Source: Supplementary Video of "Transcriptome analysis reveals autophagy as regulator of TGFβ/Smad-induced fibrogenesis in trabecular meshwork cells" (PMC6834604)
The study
The authors use primary human trabecular meshwork cells, from the eye tissue that helps maintain intraocular pressure. They inhibit autophagy genetically or with drugs, or treat the cells with TGFβ, and examine how autophagy and TGFβ signalling relate to each other.

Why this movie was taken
It follows autophagy in live cells given TGFβ2 (10 ng/mL). Cells were transduced with an adenovirus carrying GFP-LC3 (5 pfu/cell), and three days later the medium was changed to one containing TGFβ2. Green is GFP fused to LC3, an autophagosome marker: it can be spread through the cell or gathered in bright puncta, which are used to monitor autophagosomes. No label in the frames names the construct or treatment; GFP-LC3 is inferred from the text. Single panel, fluorescence imaging at 37 °C and 5% CO2. The clock starts at 00:00 and reads 04:00 at the last usable frame, but its units and the frame interval are not stated. Scale bar 20 µm.

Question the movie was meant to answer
Does the distribution of GFP-LC3 in these cells change over time in TGFβ2, and if so, how and when?

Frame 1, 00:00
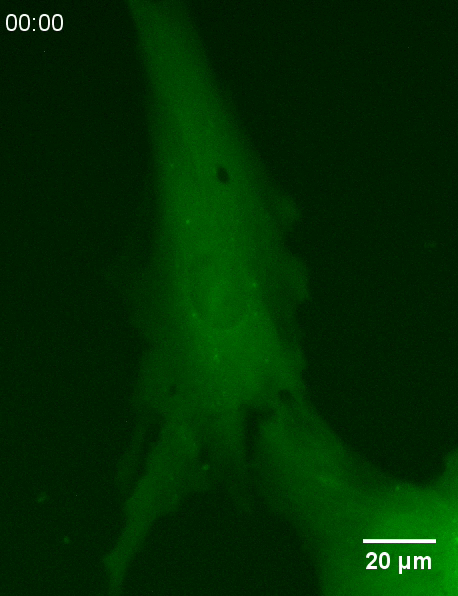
Trabecular meshwork cells are contractile, phagocytic cells that help set how easily aqueous humour leaves the eye, and they rely on autophagy to recycle damaged components. LC3 normally sits soluble in the cytosol and nucleus. When autophagy starts, it is conjugated to phosphatidylethanolamine on growing autophagosome membranes, so GFP-LC3 gathers into puncta. Fusion with lysosomes later degrades the inner pool and acid dims the GFP, so the number of puncta reflects formation minus clearance, not flux alone. The experiment asks whether TGFβ2, a cytokine raised in many glaucomatous eyes and profibrotic in this tissue, shifts that balance.

At the start, most GFP-LC3 is still soluble: an elongated cell with ragged lamellae and a long tail-like process is filled with even signal, and its nucleus shows only as a faint oval outline. A few small puncta lie mostly around that nucleus, probably basal autophagosomes, although overexpressed GFP-LC3 can also aggregate. The adjoining cell is brighter, probably because it took up more virus or is thicker there, so each cell is best compared with itself. The sharp dark holes exclude GFP-LC3 and could be vacuoles or gaps in the thin cytoplasm. Autophagosome content therefore looks low at the outset.

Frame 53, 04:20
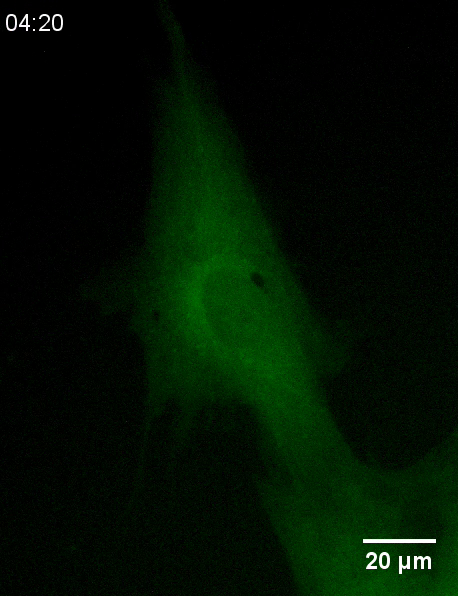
GFP-LC3 becomes concentrated around the nucleus, without a sustained build-up of bright puncta. Small puncta appear near the nucleus and in the long process facing away from the neighbour by 00:40 and 01:20, and a few brighter ones near the neighbouring cell at 03:40, but by 04:20 only fine grains remain in a perinuclear haze. Autophagosomes may be forming and clearing in turn, though focus could also hide them. The nucleus stays about as bright as the average of the cytoplasm around it and looks dark only beside a bright crescent. Net exit of nuclear LC3, which can accompany autophagy, is therefore not shown, and thicker perinuclear cytoplasm could make the crescent. Overall brightness swings along with the background, so it does not report LC3 amount.

The cell also remodels: it loses contact with the neighbour by 00:40, then extends a process back and overlaps it by 03:40, while a separate leg beside that contact thins to a faint strand. TGFβ2 may promote this, but no untreated cell is shown. The largest dark hole travels about 30 µm to the nucleus, favouring a vacuole or droplet over a cytoplasmic gap.

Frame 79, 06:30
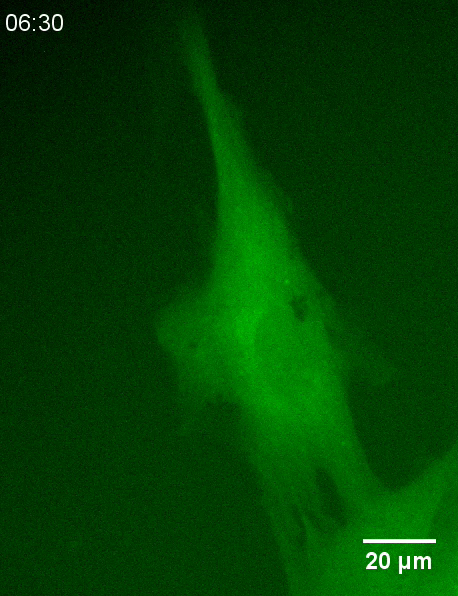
The cell contracts and moves toward its neighbour, while most of its GFP-LC3 stays diffuse. The broad sheet on its tail-side flank begins to notch by 04:50, pulls back further by 05:20, and by 05:40 has left a narrow tail and a rounded side lobe. The nucleus advances about 20 µm while the neighbour's edge barely shifts, so this is cell movement rather than stage drift. Actomyosin contraction and release of adhesions probably drive it. Gaps open near the neighbour by 06:10, suggesting that the contact is also being remodelled.

GFP-LC3 remains densest in a crescent on one side of the nucleus, possibly near the centrosome and Golgi, where autophagosomes often gather. Only isolated puncta appear, including one near the dark vacuole at 06:30, so lasting autophagosome accumulation is still not evident. The spread area falls by about 30% while cell signal above background rises by about 40%, so contraction probably concentrates the same LC3 in thicker cytoplasm. The vacuole becomes irregular and lobed, perhaps a cluster of vesicles or droplets.

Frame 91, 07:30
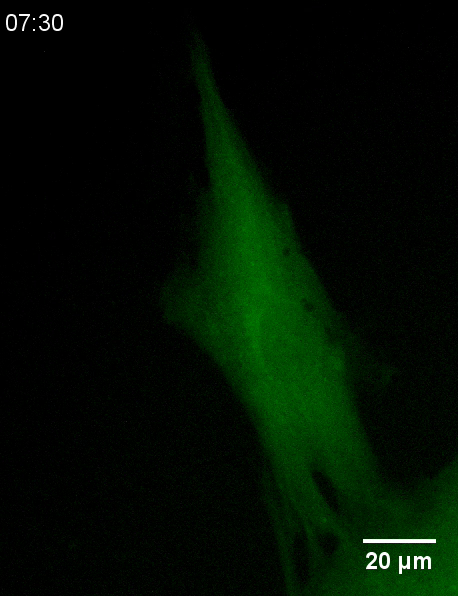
The cell tightens into a smoother spindle while its autophagosome content stays low. Between 06:40 and 07:10 the ragged margin on the neighbour side of the side lobe pulls in to a taut, concave edge, as expected when actomyosin tension acts between remaining adhesions. The nucleus barely moves, so the earlier advance has paused. Toward the neighbour the cytoplasm thins into strands around persistent gaps, probably still anchored by adhesions, while a faint, thin lamella spreads along the tail-side flank. Contraction and local protrusion therefore continue together.

Two GFP-LC3 puncta, one on the neighbour side of the nucleus and one near the contact, stand out at 06:50 but are not evident at 07:00. They could be short-lived autophagosomes or may have left focus. The perinuclear crescent persists, weaker. Cell and background dim together, so the fading is not evidence of LC3 loss.

The lobed vacuole shrinks after 06:50, and a second small hole is visible nearer the tail from 07:00, possibly a separated piece of a vesicle cluster.

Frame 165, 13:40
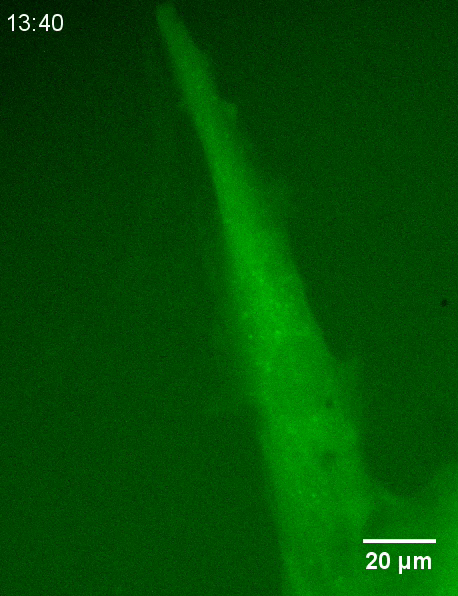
The cell now builds up a lasting population of GFP-LC3 puncta, the first clear change toward autophagosome accumulation. A few grains gather beside the nucleus by 08:30, increase by 09:40 and form a dense cluster on its tail-facing side by 10:40. The combined brightness of resolved puncta roughly doubles between 08:00 and 10:00 and stays there to 13:40, although diffuse signal rises only slightly, so a real rise is likely. Dynein transport toward the centrosome probably gathers the autophagosomes there. The cluster looks looser by 13:40, with puncta also in the process and on the neighbour side of the nucleus, but vacuole and cell outlines soften after about 11:20, so poorer focus may hide some puncta. Formation may have risen or lysosomal clearance slowed; puncta alone cannot separate these, and substantial diffuse LC3 remains.

The cell also retracts its side lobe, becomes a slender spindle and closes the gaps near its neighbour by 09:40, while short flank protrusions come and go. The dark vacuoles travel past the nucleus toward the neighbour, consistent with intracellular transport.

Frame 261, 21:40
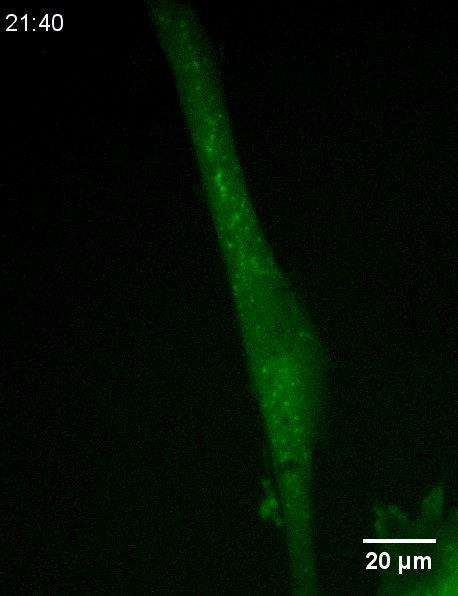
The cell now shows widespread autophagosome accumulation, strengthening the earlier rise. Between 15:40 and 15:50 the nucleus, vacuoles, neighbour's edge and puncta all sharpen in one step, and about twice as many GFP-LC3 puncta are resolved. That jump is a focus change, so many of these autophagosomes were probably already present. With focus restored, the puncta still brighten, their combined signal rising a further 1.6-fold or so from 16:20 to 21:40. By then they form bright, partly elongated clusters strung along the tail process, with another group on the neighbour side of the nucleus. Microtubule transport probably aligns them there, and the elongated spots may be touching or moving vesicles. The nucleus stays dim and nearly free of puncta. More formation, slower clearance or both could explain the accumulation; TGFβ2 is a plausible driver, but no untreated cell is shown.

The cell also separates from its neighbour: a cleft opens by 16:00, and the neighbour-facing half narrows into a thin process by 21:40. The tail extends and broadens while the nucleus shifts tailward by over 10 µm, mostly after 20:00, suggesting reversed migration. A sliver of cytoplasm beside the cell, perhaps a stranded protrusion, crumples into clumps after 20:20.

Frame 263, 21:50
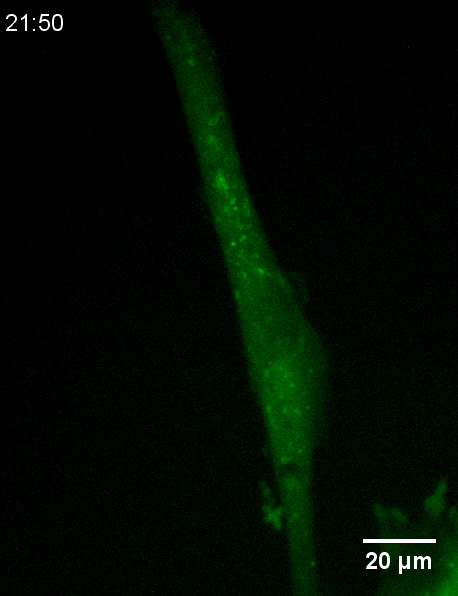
The cell keeps its large autophagosome population but rearranges it within one short interval. GFP-LC3 puncta remain abundant along the tail process and on the neighbour side of the nucleus, yet few of the smaller ones can be matched between frames. Autophagosomes are therefore probably moving along microtubules, with shifts in focus contributing; one step cannot show new formation or clearance. In the tail, some elongated clusters give way to separate spots, and a small hooked structure appears farther out, perhaps touching vesicles or a curved membrane. A bright patch still lies beside the dark vacuole without encircling it, so LC3 on the vacuole membrane itself is not established.

The nucleus and spindle outline hold steady, so the tailward shift is not visibly continuing. A faint, thin flap emerges on the flank beside the nucleus, probably a small ruffle or bleb. The stranded sliver and the neighbour's protrusions also change shape, showing that the cell edges remain active.

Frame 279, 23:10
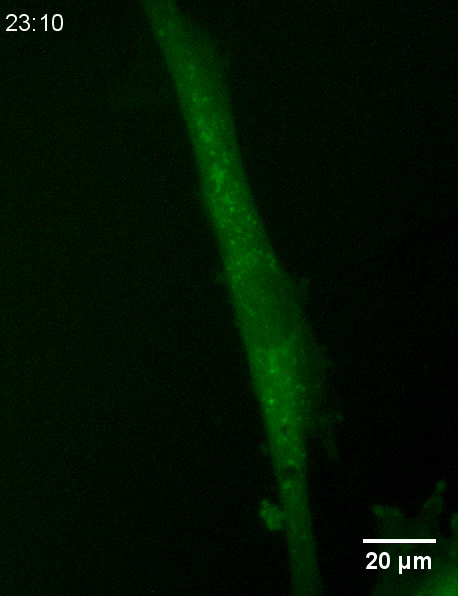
The cell maintains its high autophagosome load, now as a more finely dispersed population. GFP-LC3 puncta stay dense on both sides of the nucleus through 23:10, and many small ones fill the tail process between its bright cluster and the nucleus. That cluster stays in nearly the same place while neighbouring puncta rearrange, suggesting a gathering site with mobile vesicles around it. Background swings at 22:00 and 23:00 change how many puncta are visible, so a further net increase is not established. A steady load could reflect balanced formation and clearance or slow turnover of both.

The nucleus stands out as a clearer dark oval, which could mean less nuclear LC3 or sharper focus. The cell body narrows slightly beside it, while a thin, ragged lamella spreads from that flank toward the neighbour, faint at 22:40 and spiky by 23:10. Actin-driven protrusion probably extends it, although membrane left behind by retraction may contribute. The stranded sliver compacts into a clump. The dark vacuole stays put, still without an LC3 ring.

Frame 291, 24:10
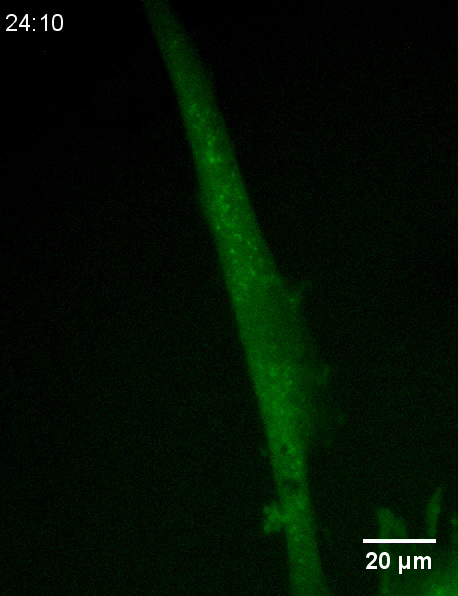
The cell keeps its high autophagosome load but spreads it further along its length. GFP-LC3 puncta remain abundant on both sides of the nucleus, and the prominent tail cluster gives way to smaller groups, so the gathering site proposed earlier looks transient. On the neighbour side, the isolated bright puncta near the nucleus become finer and less distinct by 23:50, while grains appear beyond the dark vacuole by 24:00, in a process that had few. Microtubule motors probably carry some vesicles past it, though local formation or a focus shift could look similar. Background swings again, so neither a net gain nor a loss is established.

The tail process loses its broad flank and tapers more smoothly, while the process toward the neighbour widens slightly. Actomyosin tension may be redistributing cytoplasm between them. The ragged lamella fails to become a stable front: its lower spikes withdraw and only faint remnants persist. The vacuoles hardly move, and the nucleus shows little net displacement, although its outline is less distinct.

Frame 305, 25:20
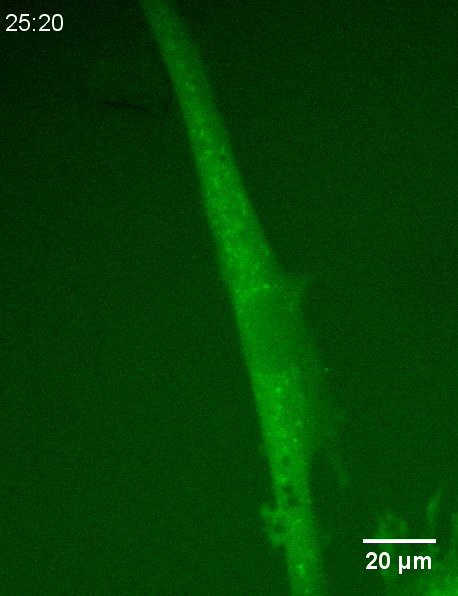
The cell holds its autophagosome load but redistributes it again, so no net gain or loss is established. GFP-LC3 puncta in the tail process no longer form a dominant cluster. Many now lie close to the nucleus, some lining its tail-facing edge by 25:10, probably through dynein-driven transport toward the cell centre. On the neighbour side, fine grain gives way to fewer, more distinct puncta by 25:20. Vesicle fusion or clustering could do this, though sharper focus could too. The background jumps at 24:20 and 25:20, so brightness is not evidence of more LC3.

The larger vacuole resolves into two adjoining round holes by 25:00, supporting the earlier idea of a vesicle cluster, although rotation or fission would look alike. Neither hole gains an LC3 ring. A small dark hole also becomes visible far out in the tail process from 24:40, so such compartments now occupy both ends of the cell.

The flank lamella, which seemed to be failing, extends again: a ragged skirt persists and a thin prong reaches toward the neighbour by 25:10, probably actin-driven. The nucleus stays put, so this protrusion is not yet moving the cell body.

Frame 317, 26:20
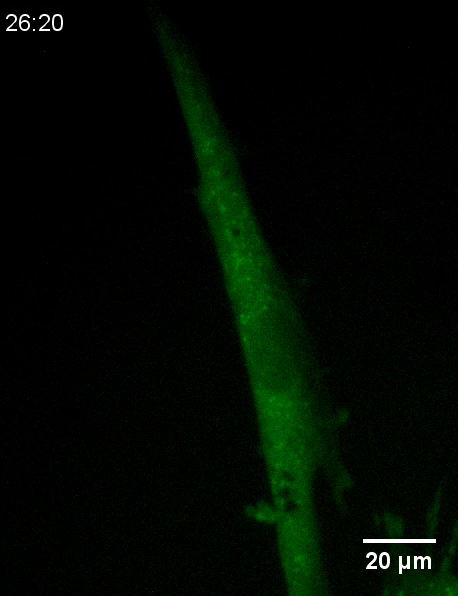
The cell body begins to move back toward its neighbour while keeping its autophagosomes. The nucleus advances steadily, its neighbour-facing edge by about 5-6 µm, reversing the earlier tailward shift. The flank prong persists and thickens, and a knobbed protrusion joins it by 26:20, as the tailward spike beside the nucleus withdraws. Actin-driven protrusion with actomyosin pulling or pushing the nucleus could explain this, although nuclear movement within the cytoplasm may contribute. The distal tail thins and fades by 26:20, perhaps retracting or lifting out of focus.

GFP-LC3 puncta are prominent in the tail at 25:40-25:50 and beside the vacuoles at 26:10, then look finer by 26:20. Cell and background dim together, so this does not establish clearance.

Three dark holes form a compact row by 26:00 as the nearest to the nucleus moves closer to the others, favouring separate vesicles over one lobed vacuole. The tail holds two small holes by 26:20, one nearer the nucleus than the hole seen there before. The supposedly stranded clump reshapes continually and appears joined to the cell margin, so it may be a live protrusion.

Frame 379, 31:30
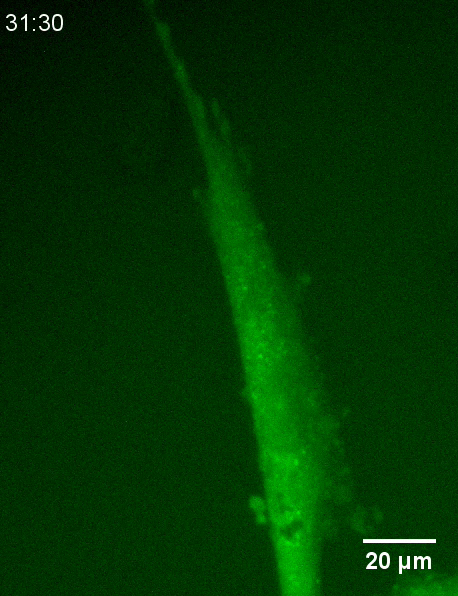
The cell migrates toward its neighbour and carries its autophagosomes with it. The nucleus's neighbour-facing edge advances fairly steadily by about 17 µm, extending the earlier reversal. Behind it, the tail collapses from a broad process into a thin, beaded strand with side remnants, mostly from 29:00 onward, like retraction fibres held by lingering adhesions. Actomyosin contraction at the rear probably works with the broad, ragged lamella that the cell builds along its flank by 29:00. The neighbour's facing spikes shrink after 29:40, so the gap is not simply being closed.

GFP-LC3 puncta still crowd both sides of the nucleus, while the distal tail loses its distinct spots, probably because vesicles are swept along with the cytoplasm. Rising background lowers contrast, so this does not establish clearance.

The row of dark holes gives way to a larger, irregular one by 28:00, suggesting vacuole fusion, although overlap is possible. LC3-rich material abuts it from 29:00, but no closed ring is resolved.

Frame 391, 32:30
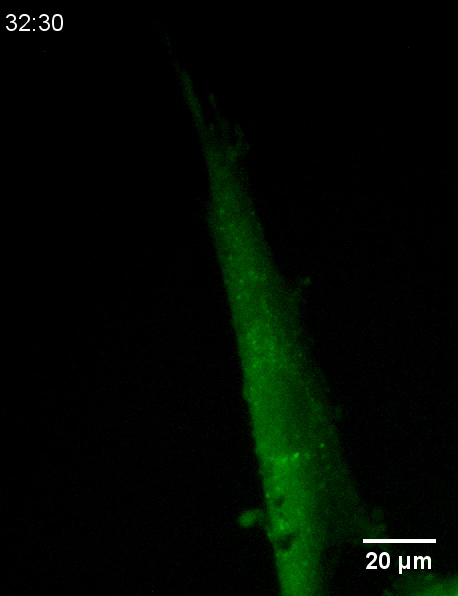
The cell pauses its advance but keeps spreading its flank, while its autophagosome load persists. The nucleus's neighbour-facing edge holds almost still, whereas the ragged margin beside it fills into a more continuous, sloping lamella from 31:40 onward. Actin-driven protrusion therefore continues without carrying the nucleus forward. The retracting tail strand fades at its tip, but the whole cell dims too, so further withdrawal is uncertain.

GFP-LC3 puncta line the neighbour-facing nuclear edge, most distinctly at 32:30, and a few appear in the flank cytoplasm from 32:20. Autophagosomes may be held against the nucleus and delivered along microtubules into the spreading region. However, the falling background and possibly sharper focus also reveal puncta, so a net rise is not established.

A smaller dark hole becomes distinct on the nuclear side of the larger one from 31:40 and is well separated by 32:30. This weakens the earlier suggestion of complete vacuole fusion, favouring overlapping or clustered vesicles, though fission is possible. Neither hole acquires an LC3 ring. The side clump rounds into a knob, so it remains dynamic.

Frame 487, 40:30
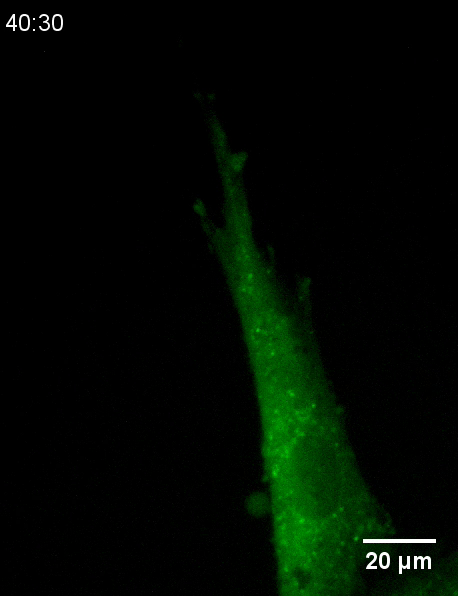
The cell resumes migrating toward its neighbour and carries its autophagosome population with it. The nucleus's neighbour-facing edge advances about 17 µm, mostly between 33:50 and 36:30 and slowly afterwards, so the earlier pause was brief. The nucleus also shifts into the flank lamella, where the cytoplasm becomes thicker and gains puncta. Behind it, the broad tail withdraws into a beaded strand with short side branches, probably retraction fibres left as actomyosin pulls the rear off lingering adhesions.

GFP-LC3 puncta gather on the tail-facing side of the nucleus by 36:30 and lie around and beyond it by 40:30. Their number and combined brightness stay about the same, but the brightest become roughly 40% brighter. Vesicle clustering or fusion could do this, as could the sharper focus suggested by the clearer nuclear outline, so a further rise is not established. Diffuse LC3 remains substantial.

The side knob becomes a smooth sphere about 7 µm wide and nearly free of puncta, resembling a bleb or a shed cytoplasmic fragment. The vacuoles move farther toward the neighbour, still without an LC3 ring.

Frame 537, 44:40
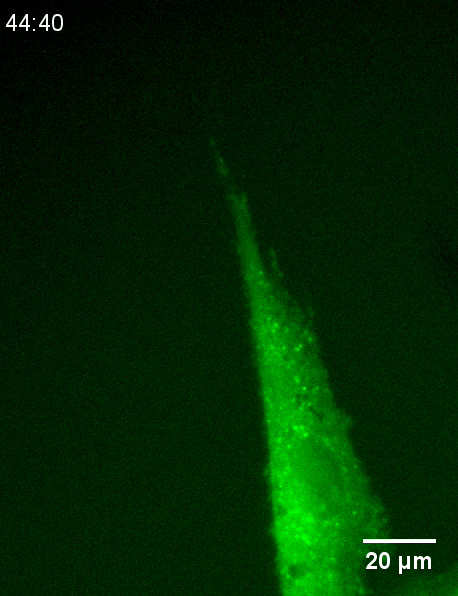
The cell withdraws its rear while keeping a high autophagosome load, and the nucleus barely moves, so the advance has paused again. The tail's side branches are drawn in between 42:00 and 44:00, leaving a smooth taper and a short, broken strand, probably as adhesions release under actomyosin tension. The spherical knob is still there at 41:10 but gone by 42:00; it could have been shed or resorbed.

GFP-LC3 puncta keep regrouping at the tail-facing edge of the nucleus, forming a bright row at 42:00 that later scatters, and by 44:40 many lie along the flank side of the tail. Several small dark vacuoles or droplets become clear there from 41:10, with puncta among them by 43:20. Autophagosomes and these compartments may share a microtubule-rich region, but no LC3 rings show fusion or engulfment.

Diffuse LC3 brightens on the neighbour-facing side of the nucleus by 44:00 despite a dark background, probably because contraction thickens the cytoplasm. A net gain in puncta is not established. The large vacuole swells by 42:00, then looks smaller by 44:40.

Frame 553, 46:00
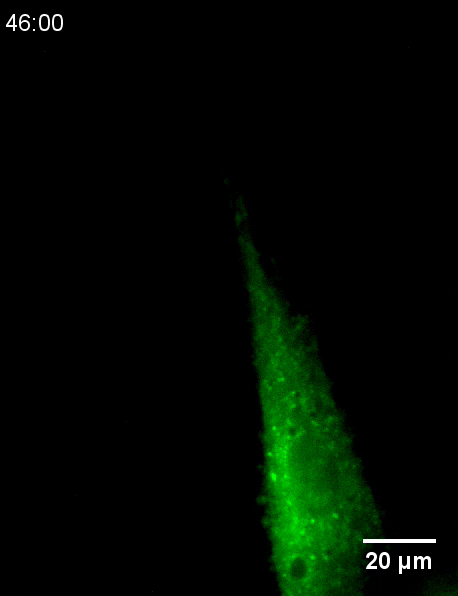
The cell holds its position and keeps its autophagosome load while its edge begins to bleb. Small, rounded, nearly punctum-free buds appear by 45:20 on the smooth margin beside the nucleus, opposite the flank, become several by 45:40 and partly subside by 46:00. Actomyosin pressure probably pushes the membrane off the cortex there; the intact oval nucleus and spread body give no sign of cell death. The tail strand seems to shorten slightly, but cell and background dim together, so fading could explain part of this.

GFP-LC3 puncta scatter through the tail-side cytoplasm and regroup along the bleb-side edge of the nucleus by 46:00. The small dark vesicles become rounder and change position between frames, with puncta beside them, notably at 45:20. Shared microtubule transport is likely, but no closed LC3 ring shows engulfment.

The large vacuole, indistinct at 45:20, becomes a well-defined oval about 5-6 µm long by 46:00. It may be swelling or merging again, though sharper focus could contribute.

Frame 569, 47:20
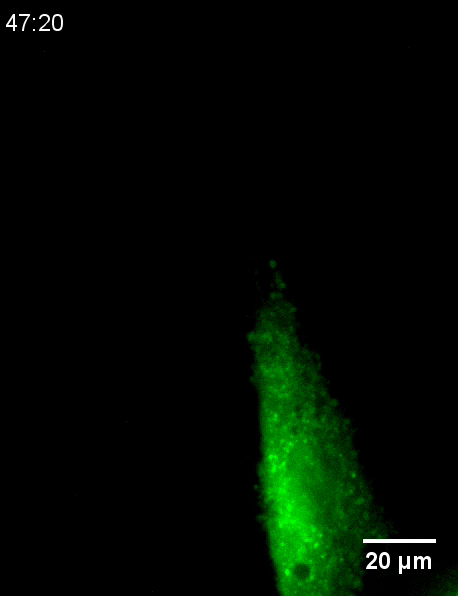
The cell pulls in its rear quickly as blebbing spreads around its edge. The continuous tail shortens by almost 30 µm, most visibly between 46:20 and 46:40 and again after 47:00, leaving a blunt end with a few beaded remnants. The background is similarly dark at both ends of the interval, so this is retraction rather than fading. Adhesions probably release under actomyosin tension, while the nearly stationary nucleus shows that the rear is catching up with the body.

Buds near the nucleus enlarge by 46:20, then mostly subside, as others spread along the tail and flank by 47:20. Rising cortical pressure could explain both blebbing and retraction. The nucleus remains oval, but such widespread blebbing makes stress or early apoptosis harder to exclude than the last note suggested.

GFP-LC3 puncta still crowd the bleb-side edge of the nucleus, and more are distinct on the flank side from 47:00. Redistribution or focus could explain these, so no net rise is established. The large vacuole persists without an LC3 ring.

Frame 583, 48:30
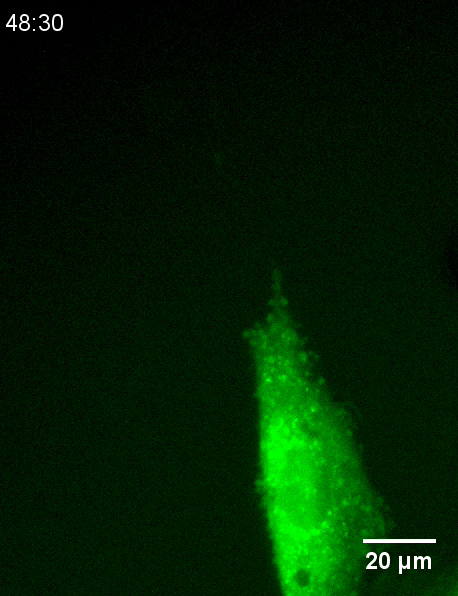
The cell pauses its rear retraction and calms part of its edge while keeping its autophagosome load. The tail tip holds nearly the same position, with a thin, beaded strand still attached, so remaining adhesions probably resist actomyosin tension. Buds along the margin beside the nucleus are numerous through 47:40, then largely flatten by 48:20, though others persist near the tail end and flank. Reassembly of cortical actin probably retracts them. This partial recovery, without nuclear shrinkage or fragmentation, makes early apoptosis less likely, but does not exclude stress. The flank bulges outward from 48:00 and forms a thin, curved ruffle by 48:30, so protrusion continues.

GFP-LC3 puncta become distinct in the tail-side cytoplasm by 48:00 and outline parts of the nucleus by 48:20. The nuclear oval now looks almost as bright as its surroundings, perhaps from cytoplasm above or below it, or more nuclear LC3. Background jumps at 47:30 and 48:30 preclude reading a net gain. The large vacuole shifts only slightly, still without an LC3 ring.

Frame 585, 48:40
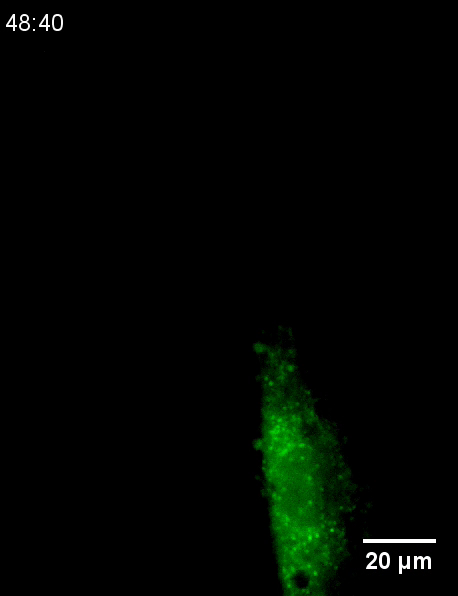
The cell holds its body in place and keeps its autophagosome load, while one part of its edge blebs again. GFP-LC3 puncta look sharper, crowding the tail-facing side of the nucleus and scattering through the tail, flank and neighbour-facing cytoplasm. Recorded signal falls by more than half across the nucleus and the rest of the cell in a single interval, and the background drops with it. Such a uniform fall removes the diffuse haze, so this shows vesicles already present and does not establish new autophagosomes or loss of soluble LC3.

A rounded bud, about 3-4 µm wide and nearly free of puncta, now stands out on the smooth margin beside the nucleus. Cortical pressure there probably still outpaces actin repair, so the calming noted earlier was partial. The tail end looks shorter and narrower, but the thin rear cytoplasm, strand and flank ruffle may only have dimmed below view, and its buds cannot be matched between frames, so further retraction is not established.

The nucleus stays oval and intact, its interior at least as bright as the flank cytoplasm, so nuclear LC3 or overlying cytoplasm remains possible. The large vacuole barely moves and still lacks an LC3 ring.

